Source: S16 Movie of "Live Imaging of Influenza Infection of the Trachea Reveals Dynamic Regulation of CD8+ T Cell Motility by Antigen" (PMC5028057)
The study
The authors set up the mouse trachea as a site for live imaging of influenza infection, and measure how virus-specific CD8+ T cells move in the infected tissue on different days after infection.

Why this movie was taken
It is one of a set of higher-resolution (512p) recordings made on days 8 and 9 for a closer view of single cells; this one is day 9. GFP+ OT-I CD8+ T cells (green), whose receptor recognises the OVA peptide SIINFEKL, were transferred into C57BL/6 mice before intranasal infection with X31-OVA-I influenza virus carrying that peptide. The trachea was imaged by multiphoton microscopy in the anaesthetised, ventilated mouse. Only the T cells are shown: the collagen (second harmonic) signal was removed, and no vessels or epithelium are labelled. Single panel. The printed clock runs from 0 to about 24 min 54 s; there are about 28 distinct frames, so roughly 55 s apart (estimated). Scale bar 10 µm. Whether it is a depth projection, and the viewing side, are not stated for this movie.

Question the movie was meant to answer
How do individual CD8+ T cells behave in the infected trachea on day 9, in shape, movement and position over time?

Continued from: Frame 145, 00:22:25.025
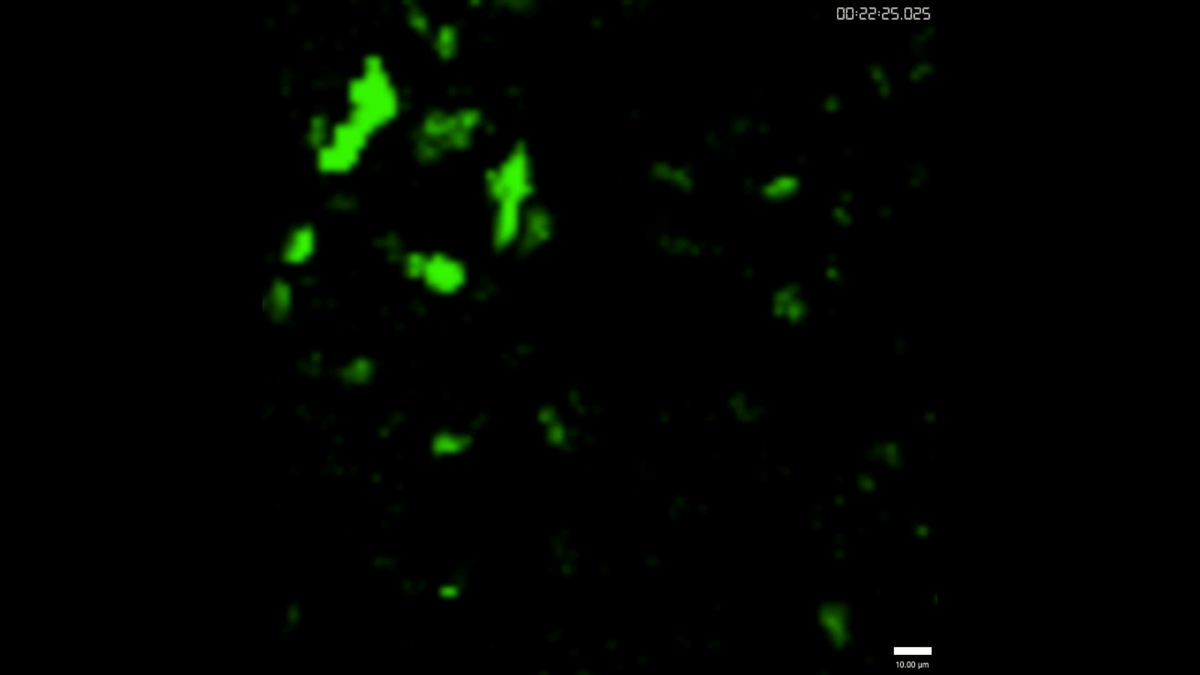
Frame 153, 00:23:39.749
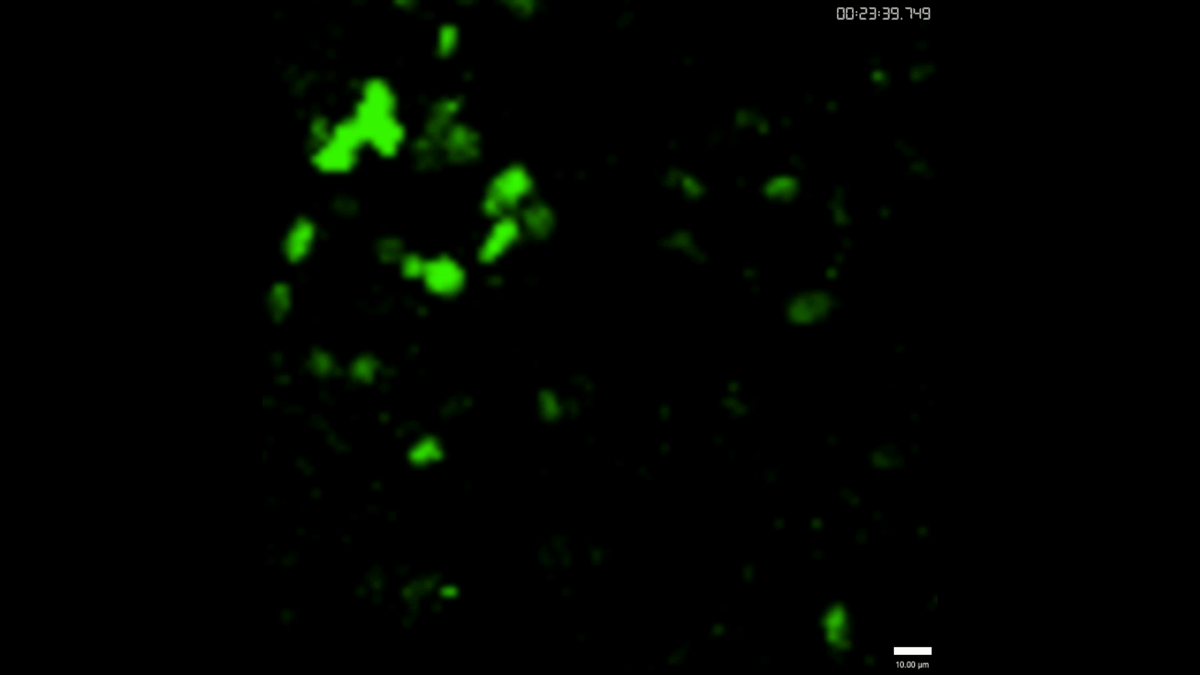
The OT-I cells in the main group part again, so their latest joining lasted under about 2.5 min and gives no sign of a lasting cluster. The 30 µm body resolves into a plump upper body and a lower rod, confirming that it contained more than one cell. The rod's centre shifts about 5 µm, and its tip closes from about 11 µm to 4–5 µm from the rounded pair, another approach to that spot. Which cell this is cannot be told after the overlap; either way, a local attractant or a confined path could explain it. The pair still does not move.

The cell that packed against the large anchored body draws in its rear by about 6 µm and pushes a blunt lobe alongside, as if its front is still advancing; the body's far end holds.

Lower down, two crawlers each move about 6–7 µm. On the sparse side, the rounded cell becomes a smooth, dimmer oval about 6 µm away, perhaps slightly deeper, while the slender cell stays put.

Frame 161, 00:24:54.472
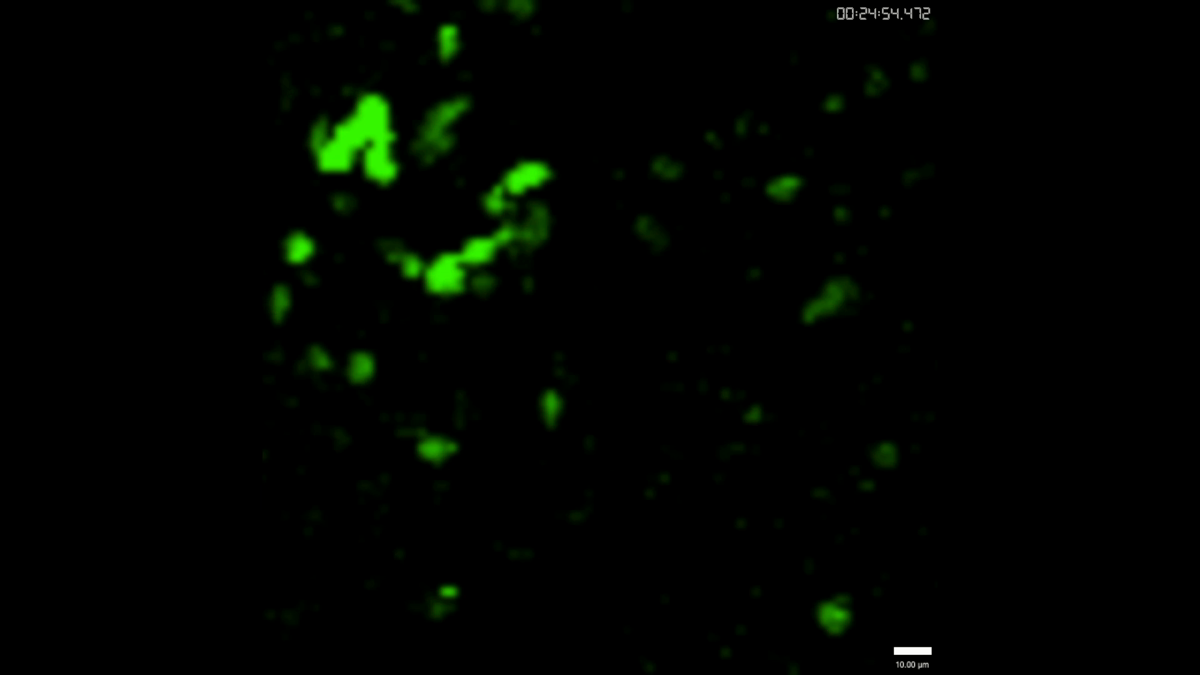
The OT-I cells reconnect at the rounded pair as the movie ends, the fourth contact there by a crawler after those at 02:29, 12:27–14:57 and 19:56. The lower rod closes its 4–5 µm gap, shifting about 6 µm (5 µm/min) until it touches the larger partner. It leaves a narrow strand toward the dimmer cell behind, probably a stretched uropod. The larger partner bulges toward it but does not move. The plump upper cell heads the opposite way by about 5–6 µm and leaves a small lobe behind, either its tail or a separate cell. Repeated arrivals favour a local attractant or confined path, but no target or killing can be seen.

Beside the large anchored body, the newcomer's lobe slides about 6 µm along and its upper end follows, so it is still crawling while the body's far end holds. On the sparse side, the smooth oval stretches to roughly 13–16 µm, so its rounding was a pause.

Over these 25 min, then, day 9 cells mix short crawls, reversals and brief contacts with many persistent residents, and even lively crawlers stay local: the sparse-side shuttler covered about 80 µm by 18:41 yet lay only about 4 µm from its start. Antigen, adhesion or matrix could hold the residents.

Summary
Effector OT-I CD8+ T cells remain in the infected trachea on day 9 and behave in two ways. Crawlers move in short amoeboid bouts, usually about 4–8 µm/min and apparently up to 10–12 µm/min; with one image every 75 s these are minimum speeds. Residents hold their place, many within about 2 µm, while neighbours pass, which argues against tissue drift.

Crawling is lively but local. The best-isolated crawler, on the sparse side, shuttles back and forth over about 18 µm: by 18:41 it has covered roughly 80 µm yet lies about 4 µm from its start. It then fades.

From 0 to 5 min, branched cells resolve into spindles and advance, probably as one actin-rich front wins. Between 6 and 10 min, a chain of cells in the main group breaks apart. A crawler touches a stationary rounded pair at 02:29; one reaches and passes it from about 12:27 to 14:57, returns near 20 min and leaves by 21 min, and a crawler touches it again at 24:54. Main-group cells also gather near 18:41, join near 22:25 and part by 23:40.

The large elongated body, the rounded pair, a compact cell near the upper edge and two cells at the near edge of the main group stay throughout. The slender sparse-side cell settles from 03:44, after moving about 8 µm. The distant lone cell ends within a few micrometres of its start. Antigen, adhesion or matrix could hold these cells; none is labelled.

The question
The movie answers this partly. Shape and short-term movement are clear: crawlers alternate between branched, stretched and rounded forms, reverse often and make contacts that usually last minutes. Frames 03:44–07:28 show branching and advance; 04:59–17:26 on the sparse side show repeated reversals; 11:12–16:11 and 19:56–21:10 show arrival at and departure from the rounded pair. Comparing 00:00, 12:27 and 24:54 shows residents in place among changing neighbours. Fast movement with little net displacement fits the rapid but confined surveillance described in this trachea once virus is cleared (PMC7444504).

Identity after overlap, depth changes and the number of cells in the large body remain uncertain, because the brightest cells are near display saturation and merge on contact. That body covers about 190 µm², several times a compact cell, which favours more than one cell. The movie cannot place cells relative to epithelium or vessels, or show antigen recognition or killing. Nor can it establish how day 9 differs from other days: in the companion day 9 recording (S15) most cells are rounder and stay put, so fields differ even within a day.

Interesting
First, crawlers contact the same stationary pair four times (02:29, about 12:27–14:57, 19:56 and 24:54). The crawler may be one cell throughout, but overlaps at 06:14–08:43 and after 22:25 break the track. A local attractant or a confined path could explain the visits; the visits are clear, attraction is uncertain. Label antigen-presenting cells, infected cells and matrix, compare visits with randomised tracks, and block chemokine receptors.

Second, residence can end. The compact cell in the upper chain holds to 13:42, then stretches and leaves its place by 17:26; a lower rounded cell holds until 12:27, opens into a Y by 13:42 and probably lingers at a new place about 13 µm away. This could mean released adhesion or fading antigen signals. I am moderately confident, since depth change may contribute. Image calcium or a Nur77 reporter during imaging, and add or block antigen: added SIINFEKL restored arrest on day 9, yet blocking the peptide-MHC complex slowed cells rather than freeing them (PMC7444504), so antigen may both hold and drive them. Blocking CD49a or CD103 would test adhesion.

Third, branching often precedes movement along a single axis, as around 00:00–01:15, 03:44–05:00 and 11:12–12:27. It may be how cells choose a path. The outward cell makes similar moves while branching (about 9 µm by 06:14), and one star-shaped figure there was probably two overlapping cells, so the sequence is only suggestive and the mechanism is a guess. Faster imaging with an F-actin reporter and Arp2/3 inhibition would test it.

